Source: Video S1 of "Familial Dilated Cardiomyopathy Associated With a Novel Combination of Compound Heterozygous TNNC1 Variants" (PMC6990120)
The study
The authors examine two variants of TNNC1, the gene for cardiac troponin C (the calcium sensor of the heart's contractile filaments), found in two siblings. They edit the gene in the frog Xenopus tropicalis and separately test variant proteins in permeabilised pig heart muscle.

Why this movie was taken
It is part of the in vivo test of losing tnnc1. One-cell embryos were injected with Cas9 protein and a guide RNA against tnnc1 (F0 animals); controls were uninjected. Tadpoles at about stage 42 to 45 were embedded in low-melt agarose and imaged live by optical coherence tomography (label-free; grey level is light scattered back by tissue). Top panel: control; middle and lower panels: two views labelled TNNC1-F0 mutant. Early labels mark ventricle, left atrium (LA) and right atrium (RA) and later disappear. Whether both mutant views are from one animal is not stated. Scale bars 50 µm; frame interval not stated.

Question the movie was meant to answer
How do the heart chambers look and move in control and tnnc1-edited tadpoles?

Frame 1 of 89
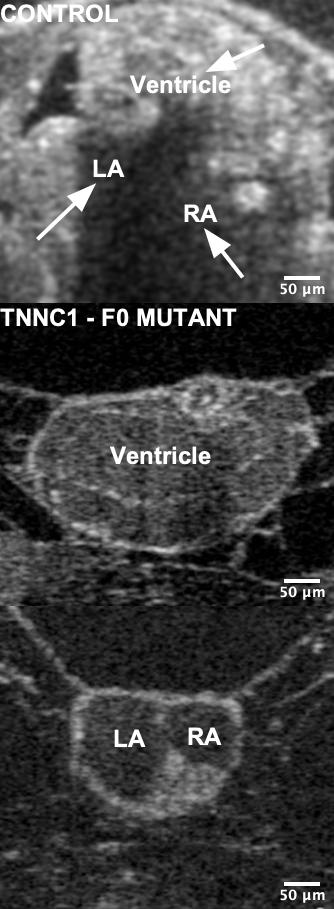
The tadpole heart has two atria that receive blood and pass it to a single ventricle, which pumps it out. In each heartbeat, calcium released inside the cardiomyocytes binds troponin C on the thin filaments. Tropomyosin then shifts, myosin can grip actin, and the wall shortens; as calcium is pumped away, the muscle relaxes and the chamber refills. Cutting tnnc1 should leave the electrical and calcium signals with too little sensor to turn them into force. F0 animals are usually mosaic, however, so some cells may keep working protein (PMC7473854).

The control ventricle sits closely against the surrounding tissue and looks thick and grainy, while its atria lie in a dark region that may partly be shadow from the tissue above. The edited ventricle is a broad sac, roughly 400 µm across, with a thin bright rim, a faint beaded line inside it and no clear trabeculae. Its atria are also thin-walled, with a partial septum and brighter material, perhaps pooled blood cells, beside the right atrium. Dark spaces crossed by fine strands surround both mutant views, which suggests pericardial oedema, as expected when a heart pumps poorly. A single frame cannot show whether any chamber is beating, and the planes may not match.

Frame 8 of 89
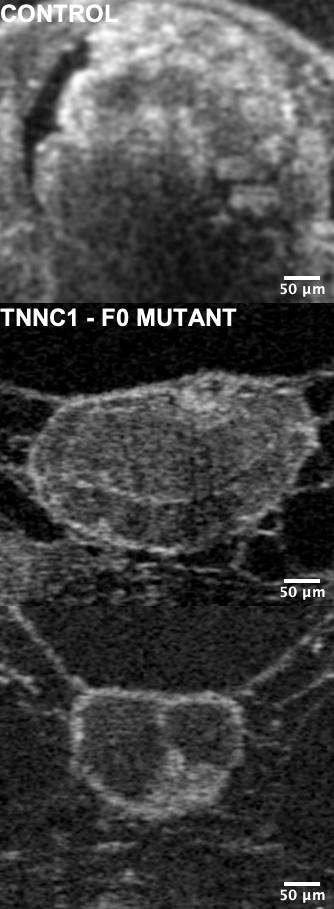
The control ventricle tops up and then begins to contract. At first its shoulder presses into the neighbouring fluid space and its deep margin moves about 25 µm further into the body, most likely because calcium has left troponin C and the relaxed wall yields to blood. The margin is deepest about midway through the interval and has risen by nearly 20 µm at its end, so cross-bridges are probably already pulling. As this turn approaches, the lobe beside the shoulder, likely atrial wall, peels off the body wall. The fluid space stretches beside it into a long, narrow slit, which fits an atrium emptying just before ventricular contraction. Dark pockets inside the ventricle are probably blood spaces between trabeculae.

The edited ventricle is not quite still. It first rests, then the line inside it lifts by about 12 µm and the outer roof bulges slightly outward. This is far smaller than the control's movement and could be weak contraction by mosaic cells that kept troponin C, or passive displacement. The edited atria hold their outer shape; their septum looks more complete, which may only reflect a small change of plane.

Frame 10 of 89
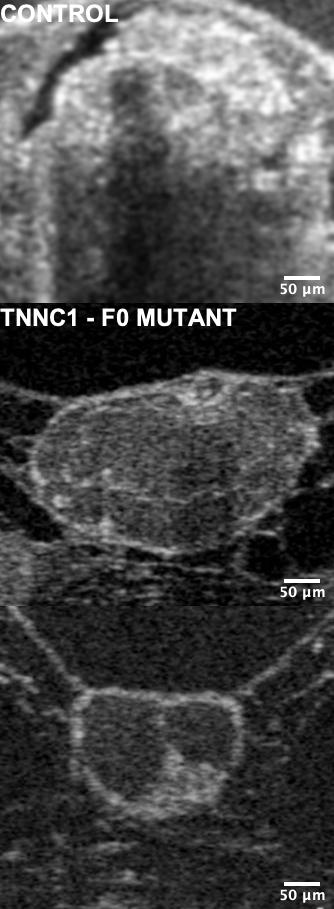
The control ventricle is contracting, with calcium presumably binding troponin C so that cross-bridges shorten the wall. Its deep margin rises by about another 20 µm. The fluid space climbs along the outer side of the ventricle as the wall leaves the body wall, while the slit's lower end closes because the likely atrial lobe presses back, as expected if that atrium refills once its own push ends. Inside, the scattered dark pockets give way to one deeper dark zone beneath the outer wall, perhaps the last large blood space between trabeculae, although its downward column is at least partly optical shadow.

The edited ventricle goes on with its small movement. The inner line lifts a few micrometres more, the roof bulges outward and one end of the outer wall edges inward by a couple of micrometres. A squeeze at one end that pushes fluid against the roof would look like this, but so would passive displacement. Bright points strengthen beside the inner line and the rim, probably wall structure moving into the plane. The edited atria change no more than neighbouring-frame flicker.

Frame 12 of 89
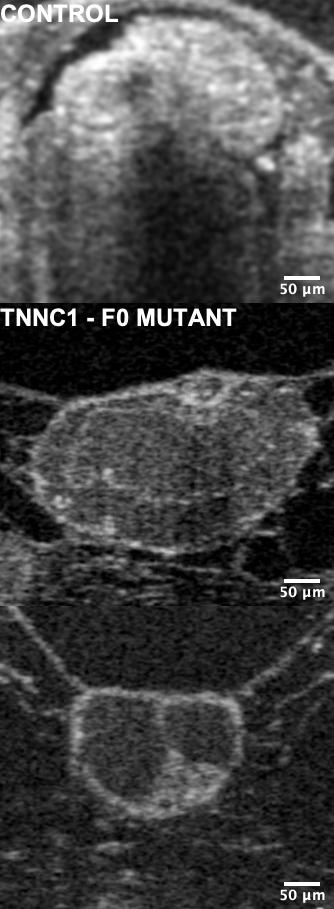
The control ventricle continues to contract. Calcium is presumably bound to troponin C across the wall, so cross-bridges keep forming and the muscle shortens. The far side of the ventricle draws inward and rounds up. The dark fluid gap between it and the body wall extends further over the top, and a cleft appears along its lower margin beside a bright spot.

The dark zone under the outer wall shrinks to a small pocket, which fits blood being squeezed from between trabeculae. The column below it stays dark and widens, so that part is mostly shadow. A faint curved boundary emerges below the cleft, possibly an atrial wall bulging as the atrium refills.

The edited ventricle reaches the limit of its small movement and pauses there. Its inner line now lies about 20 µm higher than at rest, its roof bulges by roughly 7 µm and one end of its wall is drawn in by about 5 µm. The outline encloses no less area than before, so this motion ejects little or nothing in this plane, as expected if most muscle lacks its calcium sensor. The edited atria keep their outline.

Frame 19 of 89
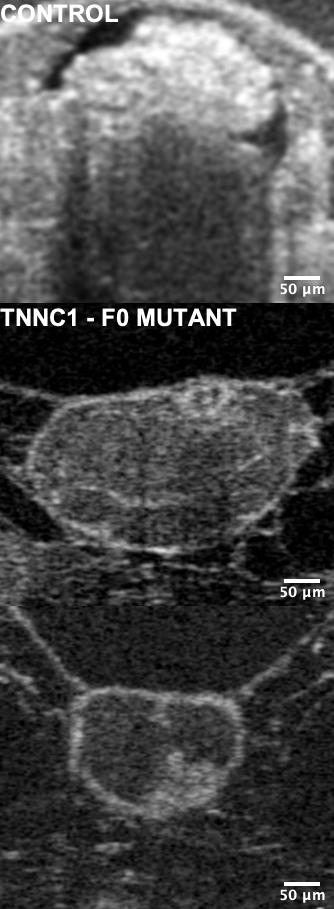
The control ventricle probably goes on contracting and ends this interval compact. Its blood-space pocket under the outer wall stays through the first few frames, then disappears as the muscle becomes more evenly bright, as expected when trabeculae press together and expel blood. The cleft at its lower margin stays narrow at first, then opens into a wedge of fluid as the wall retracts. A thin bright line borders the wedge below, perhaps atrial wall, but shadow hides any atrial filling.

The edited ventricle relaxes back from its small movement. Over about five frames its inner line sinks by roughly 20 µm, the roof flattens and the drawn-in end moves out again; it then stays at rest. The bright points fade as the line sinks, and a short oblique strand appears near the opposite wall, so these features probably belong to tissue that leaves and enters the plane as the wall moves. An out-and-back motion of this kind fits a feeble twitch better than one-way drift, although passive displacement is possible. The edited atrial septum keeps a stub of about the same length, with a gap below it, and the outer wall hardly moves.

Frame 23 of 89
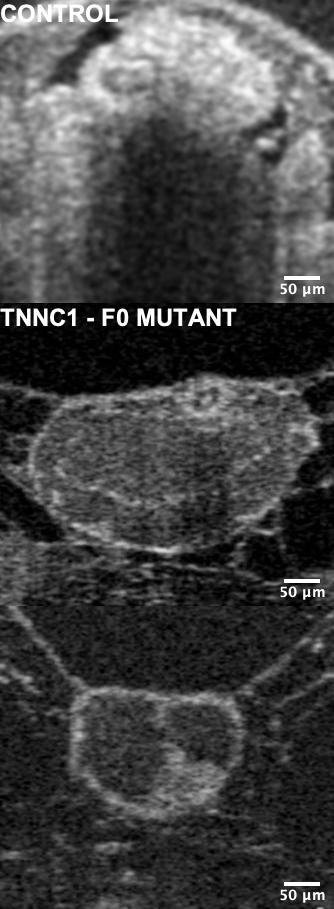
The control ventricle is probably near the end of contraction and stays compact. Its shoulder draws in slightly beside the fluid gap, with no return to the broad filled shape, and its deep margin now lies about 90 µm shallower than when it was fullest. A small dark pocket ringed by bright muscle appears under that shoulder only in the last frame. It may be a blood space reopening as relaxation begins, but a shift to another slice would look the same. Bright tissue enters the lower fluid wedge over the last two frames, possibly atrial wall or blood vessel carried in as neighbouring parts move.

The edited ventricle stays at rest after its small excursion, with its inner line steady and its oblique strand fading to a dotted line. The edited atria also hold still: the septum keeps its stub and gap, and only its brightness varies from frame to frame. While the control holds its muscle shortened, neither edited view shows any sustained shortening, consistent with too little calcium-bound troponin C.

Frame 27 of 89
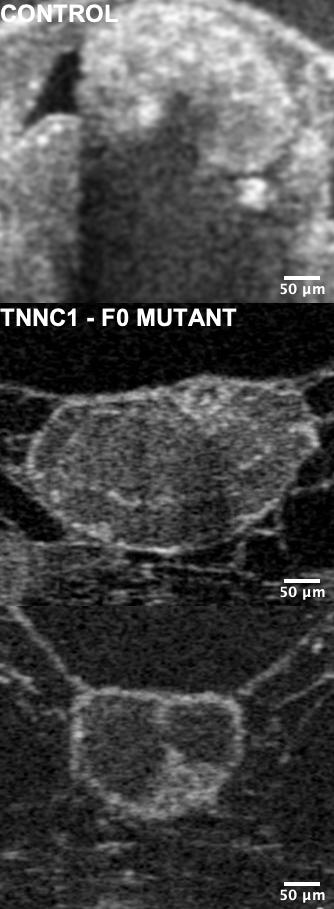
The control ventricle is now most likely relaxing and refilling. As calcium leaves troponin C, cross-bridges let go and incoming blood can stretch the wall. A flat dark band opens beneath the outer wall first, then rounded dark pockets edged by bright muscle, which fits blood spaces reopening between trabeculae and supports the relaxation reading of the last pocket. The far lobe of the ventricle then swells about 60 µm deeper into the body in only four frames, much faster than it emptied, and reduces the fluid wedge below it to a thin slit. The fluid gap at the shoulder becomes taller, so the heart may also be tilting, or the neighbouring atrial tissue retracting. The central dark notch is partly shadow.

The edited ventricle stays at rest, with its inner line in place though broken into a short arc, and the edited atrial septum and wall stay almost unchanged. Neither view shows filling to match the control, consistent with a heart that ejected little beforehand.

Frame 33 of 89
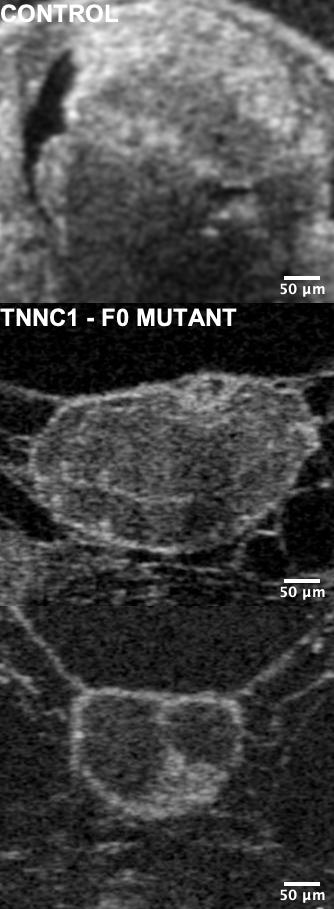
The control heart finishes filling its ventricle, with an atrium probably emptying beside it. The ventricle's muscle spreads into the central notch over the first few frames, so the lobes merge into one broad dome. A wide, weakly scattering zone then appears beneath its outer wall, which fits blood filling the spaces between trabeculae while little calcium is bound to troponin C. The deep margin reaches its furthest point, about 90 µm deeper than in the compact state, and lifts slightly in the last frame, so contraction may be starting. The lobe below the shoulder, possibly atrial wall, draws away from the body wall and rounds up as fluid extends beside it into a thin crescent. This matches the long slit at the end of the first filling, so it supports a repeating beat, and it explains why the gap grew taller earlier.

The edited ventricle rests at first, then its inner line starts to lift again, by about 10 µm, while the roof begins to bulge. This repeats the small movement seen earlier, which makes a one-off plane shift less likely. The edited atria keep their outline and septal stub.

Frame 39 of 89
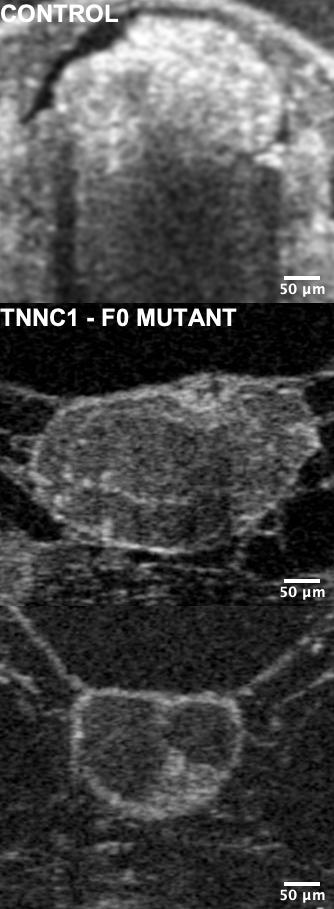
The control ventricle is contracting again, probably as calcium rebinds troponin C and cross-bridges pull the wall inward. Its far margin rounds up first, rising by about 50 µm, and a cleft reopens beside the same bright spot. The fluid gap then extends over the top of the ventricle, and the cleft spreads up the far side. Meanwhile the weakly scattering zone breaks into pockets and gives way to dense, bright muscle, as expected if blood is squeezed from between trabeculae. This repeats the earlier contraction pattern, so a cyclic beat explains the control better than one-way plane drift. The lobe at the shoulder presses back against the body wall and closes the fluid crescent beside it, which could be an atrium refilling, though shadow hides its deeper part.

The edited ventricle completes a second small excursion. Its inner line lifts to about 20 µm above rest, pauses and starts to sink, while the roof bulges and one end of the wall is drawn in by a few micrometres. The bright points reappear at the same two places, so they are probably fixed wall structures rather than drifting blood cells. This looks like a regular, very weak twitch, perhaps from mosaic cells with working troponin C, although passive pulsation is possible. The edited atria and septum barely change.

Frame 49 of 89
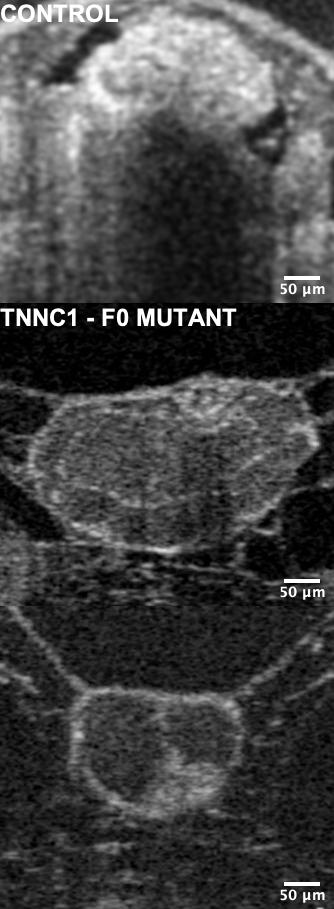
The control ventricle carries its second contraction through to a compact shape, presumably with calcium-bound troponin C keeping cross-bridges working. The cleft at its lower margin lengthens into a slit, then opens into a fluid wedge as the far wall retracts. The shoulder draws in last, as a small pocket ringed by bright muscle becomes distinct beneath it and bright tissue enters the wedge. The same order occurred in the first contraction, about 26 frames earlier, and the deep margin stops at the same level, which strengthens the case for a regular beat. The deep centre remains shadowed.

The edited ventricle finishes sinking back from its second small excursion in the first couple of frames and then rests. Its bright points fade and its oblique strand returns as the inner line settles, as they did after the first excursion, so these changes follow the wall's own movement rather than drift of the plane. The inner line then becomes more continuous, perhaps marking endocardium. The atrial outline and septal stub barely change, so neither view shows effective pumping.

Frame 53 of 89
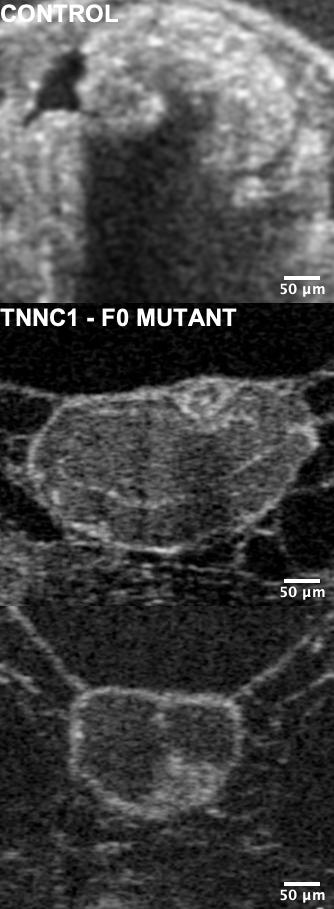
The control ventricle probably leaves contraction and starts its next refilling, as calcium comes off troponin C and cross-bridges release. The fluid wedge beside its far lobe narrows to a slit first. Dark pockets then open between bright muscle strands, fitting blood re-entering the spaces between trabeculae, and the lobe swells nearly 60 µm deeper into the body, most clearly in the last steps. This repeats the earlier relaxation about 26 frames on, so it again points to a regular beat. The fluid gap at the shoulder also grows taller at the same phase as before, which favours beat-linked retraction of the neighbouring, possibly atrial, tissue over random tilt. The notch between the lobes is partly shadow.

The edited ventricle stays at rest between its small excursions, with its inner line in place though broken into a short arc. The small ring under its upper wall sharpens without any movement there. The edited atria hold their shape, with only slight septal flicker, so neither view fills as the control does.

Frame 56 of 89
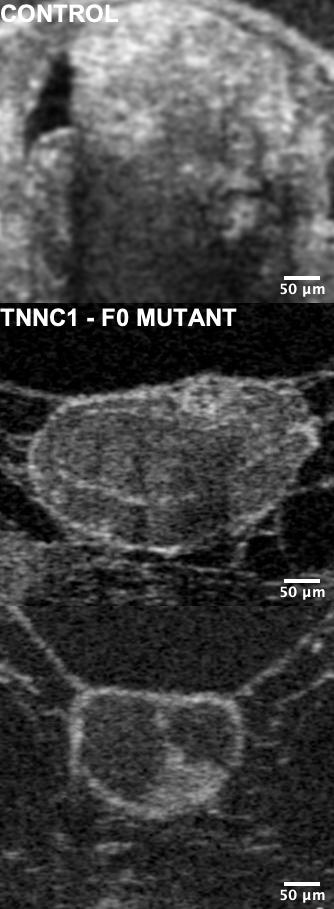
The control ventricle is probably still filling, now stretching at its shoulder as well as its far lobe. With little calcium on troponin C, few cross-bridges resist incoming blood. The shoulder pushes outward by roughly 10 µm, narrowing the fluid gap beside it, and the far lobe carries its margin and bright spot nearly 30 µm deeper. The central notch fades unevenly before the muscle and weakly scattering tissue form one broad dome; shadow hides the depth. The neighbouring, possibly atrial, lobe rounds its upper corner as fluid starts to extend along its body-wall side, which would fit an atrium emptying. The same sequence appeared about 26 frames earlier, supporting another turn of the beat.

The edited ventricle stays at rest until the last frame, when its inner line may just begin to lift. Its small ring blurs and its oblique strand fades at the same time. The edited atria hold their shape, with the probable blood pool only slightly more distinct. Neither view shows chamber filling like the control's, consistent with muscle short of its calcium sensor.

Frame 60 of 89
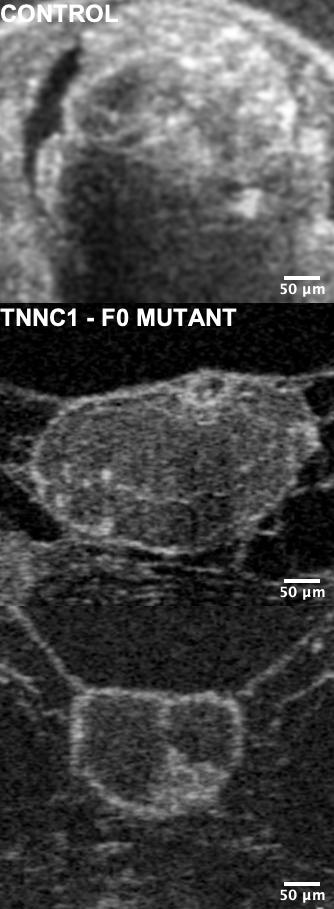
The control heart finishes ventricular filling with a probable push from its atrium and then turns toward contraction. The lobe beside the shoulder, likely atrial wall, narrows step by step as it peels off the body wall and fluid extends alongside it into a crescent. The ventricle's deep margin reaches its lowest point midway and has risen by about 15 µm in the last step, so calcium is probably already binding troponin C while the crescent is still long. In that step a weakly scattering pocket, crossed by curved bright strands, opens under the nearby outer wall. It may be blood driven between trabeculae by the atrium, but its abrupt entry could also be muscle sliding through the plane. The same pairing appeared about 26 frames earlier.

The edited ventricle starts its third small excursion. Its inner line lifts by about 17 µm, its roof bulges and one end of its wall draws in slightly, while bright points reappear at the same places. A regular, feeble twitch now explains this better than drift of the plane, though passive pulsation remains possible. The edited atria hold their size, with no emptying like that of the control lobe.

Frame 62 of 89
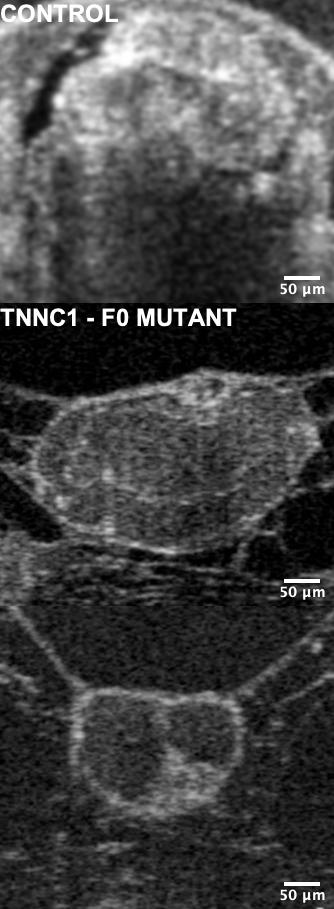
The control ventricle's third contraction becomes plain, as calcium presumably binds troponin C and new cross-bridges pull the wall inward. Its deep far margin lifts first, carrying the bright spot outward by a few tens of micrometres as a cleft opens beside it. One frame later the fluid gap reaches further over the top, and the weakly scattering pocket gives way to brighter muscle, fitting blood squeezed from between trabeculae. The likely atrial lobe presses back against the body wall and closes the lower end of the fluid crescent, as expected if it refills once its own push ends. This handover follows the peeling seen just before, so it supports atrium-then-ventricle coordination.

The edited ventricle holds the peak of its third small excursion, with its inner line about 20 µm above rest and its roof bulged. The peaks are spaced by about 25 frames, slightly less than the control's 26, so the edited ventricle follows its own rhythm rather than mirroring the control recording. The edited atria keep their size and septal stub, and neither view shows effective pumping.

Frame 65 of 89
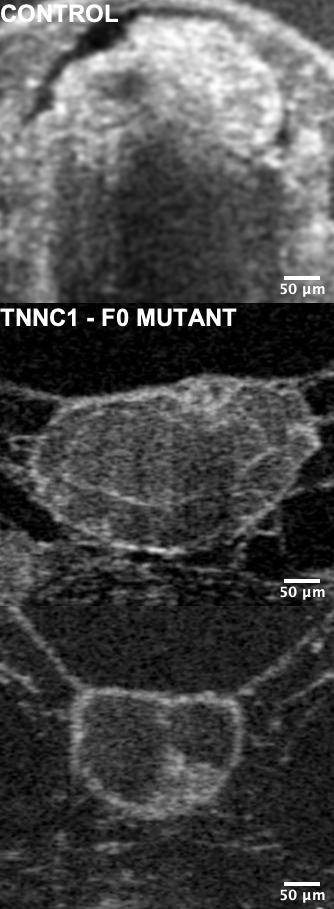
The control ventricle is now well into its third contraction, with calcium-bound troponin C presumably keeping cross-bridges pulling across the wall. The far margin rounds up first, and its lower cleft climbs alongside it. The largest change comes in the last step, when the fluid gap runs over the top and down the far side as the lobe pulls away from the body wall. Its muscle becomes dense and bright, fitting trabeculae pressed together as blood leaves. A dark pocket persists under the shoulder, so emptying there may lag, or this may be neighbouring atrial space. The gap beside the likely atrial lobe thins at its lower end, consistent with atrial refilling. The deep centre stays shadowed.

The edited ventricle is already relaxing from its third small excursion while the control still shortens. Its inner line sinks by about 15 µm, the roof flattens, the bright points fade and the oblique strand returns. Line and strand now trace a partial inner contour, perhaps endocardium or a thin inner wall. Such a brief movement contrasts with the control's long contraction and fits feeble force. The edited atria barely change, so neither view shows effective pumping.

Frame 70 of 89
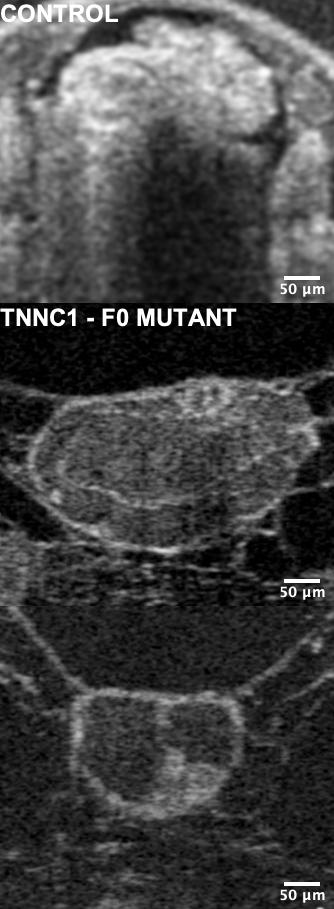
The control ventricle completes most of its third contraction, with calcium-bound troponin C presumably still holding cross-bridges at work while blood leaves the last spaces. The far lobe lifts away from deeper tissue first, so the cleft at its lower margin turns inward and becomes a slit beneath the muscle. The dark pocket under the shoulder empties later: it shrinks unevenly and is nearly gone by the end, when the wall is dense and bright. This fits my suggestion of lagging emptying, although neighbouring atrial space or a shift of slice could look similar. Tissue below the shoulder brightens as the pocket closes, perhaps because less blood blocks the light, while the deep centre stays shadowed.

The edited ventricle settles the last few micrometres back to rest and then stays still. Its inner line extends into a curve around one end, probably endocardium, and its oblique strand thins. The edited atria change only by slight septal flicker, so neither chamber view shows ejection to match the control.

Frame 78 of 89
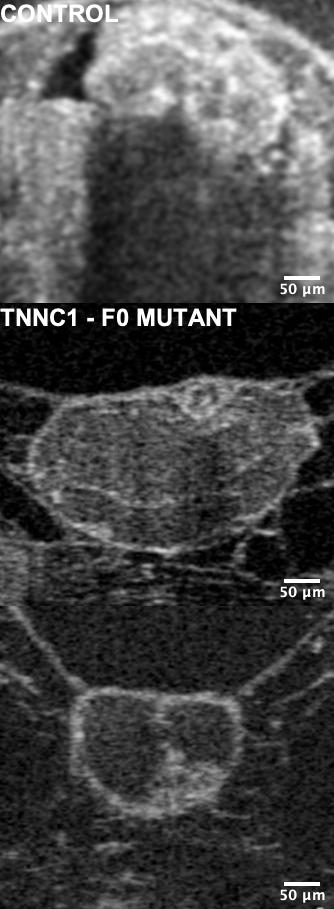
The control ventricle finishes its third contraction and then switches quickly into relaxation, presumably as calcium leaves troponin C and cross-bridges release. It first stays dense and compact while its shoulder draws in and a fluid wedge opens under the far lobe. Bright tissue then enters the wedge, and in the last two steps the lobe swells about 35 µm deeper and presses back against the body wall, closing the gap over the top. Dark pockets between bright strands fit blood re-entering the trabecular spaces. The shadow below now reaches sharply to the shoulder's edge, perhaps because returning blood blocks more light. Slow emptying over about 17 frames and release within a few frames recur about 26 frames after the last cycle, as expected of a regular beat.

The edited ventricle stays at rest between its small excursions. Its inner line shortens to an arc and its small ring, perhaps a vessel or fold in section, sharpens again. The edited atria show only septal flicker, so neither view shows effective pumping.

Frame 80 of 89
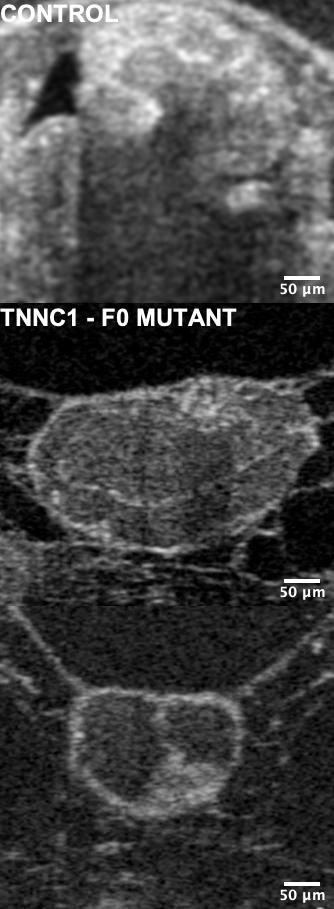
The control ventricle carries its third refilling from the far lobe to the shoulder, presumably because little calcium remains on troponin C and the relaxed wall yields to incoming blood. The far lobe stretches first and keeps going, driving its lower margin about 30 µm deeper while the fluid there is pressed to a thin slit. The shoulder then bulges outward, and the notch between the lobes begins to fill with weakly scattering tissue, though shadow hides its depth. The neighbouring, probably atrial, tissue draws away and rounds its upper corner, so the fluid gap shifts and lengthens beside it; this would fit an atrium starting to empty. The order matches the two earlier fillings.

The edited ventricle is still at rest. Its small ring again blurs into a bright patch and its oblique strand looks longer, but its inner line and outline hold. The edited atria keep their outline and septal stub, so neither view shows effective filling or ejection.

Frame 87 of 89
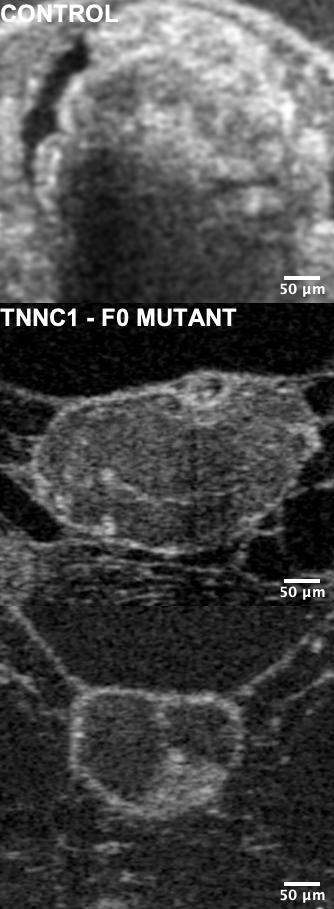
The control heart probably tops up its ventricle with a third atrial push and then starts to contract. The central notch fades unevenly as the relaxed ventricle spreads into a dome, with its deep margin reaching its lowest point just past the middle of the interval. The likely atrial lobe thins and peels from the body wall, with fluid opening beside it into a crescent. A weakly scattering zone, probably blood between trabeculae, grows under the outer wall only after that peeling starts. By the last step the deep margin has risen nearly 20 µm, the shoulder bulges into the fluid gap and the crescent's lower end narrows. Calcium is therefore probably binding troponin C again while the atrium begins to refill.

The edited ventricle makes a fourth small excursion. Its inner line lifts by about 20 µm, its roof bulges and one end of the wall draws in slightly, while the bright points reappear at their usual places, about 25 frames after the last time. This fits a regular but feeble twitch, perhaps by mosaic cells that kept troponin C, though passive pulsation is possible. The edited atria hold their size, so neither view shows a matching atrial push or ventricular filling.

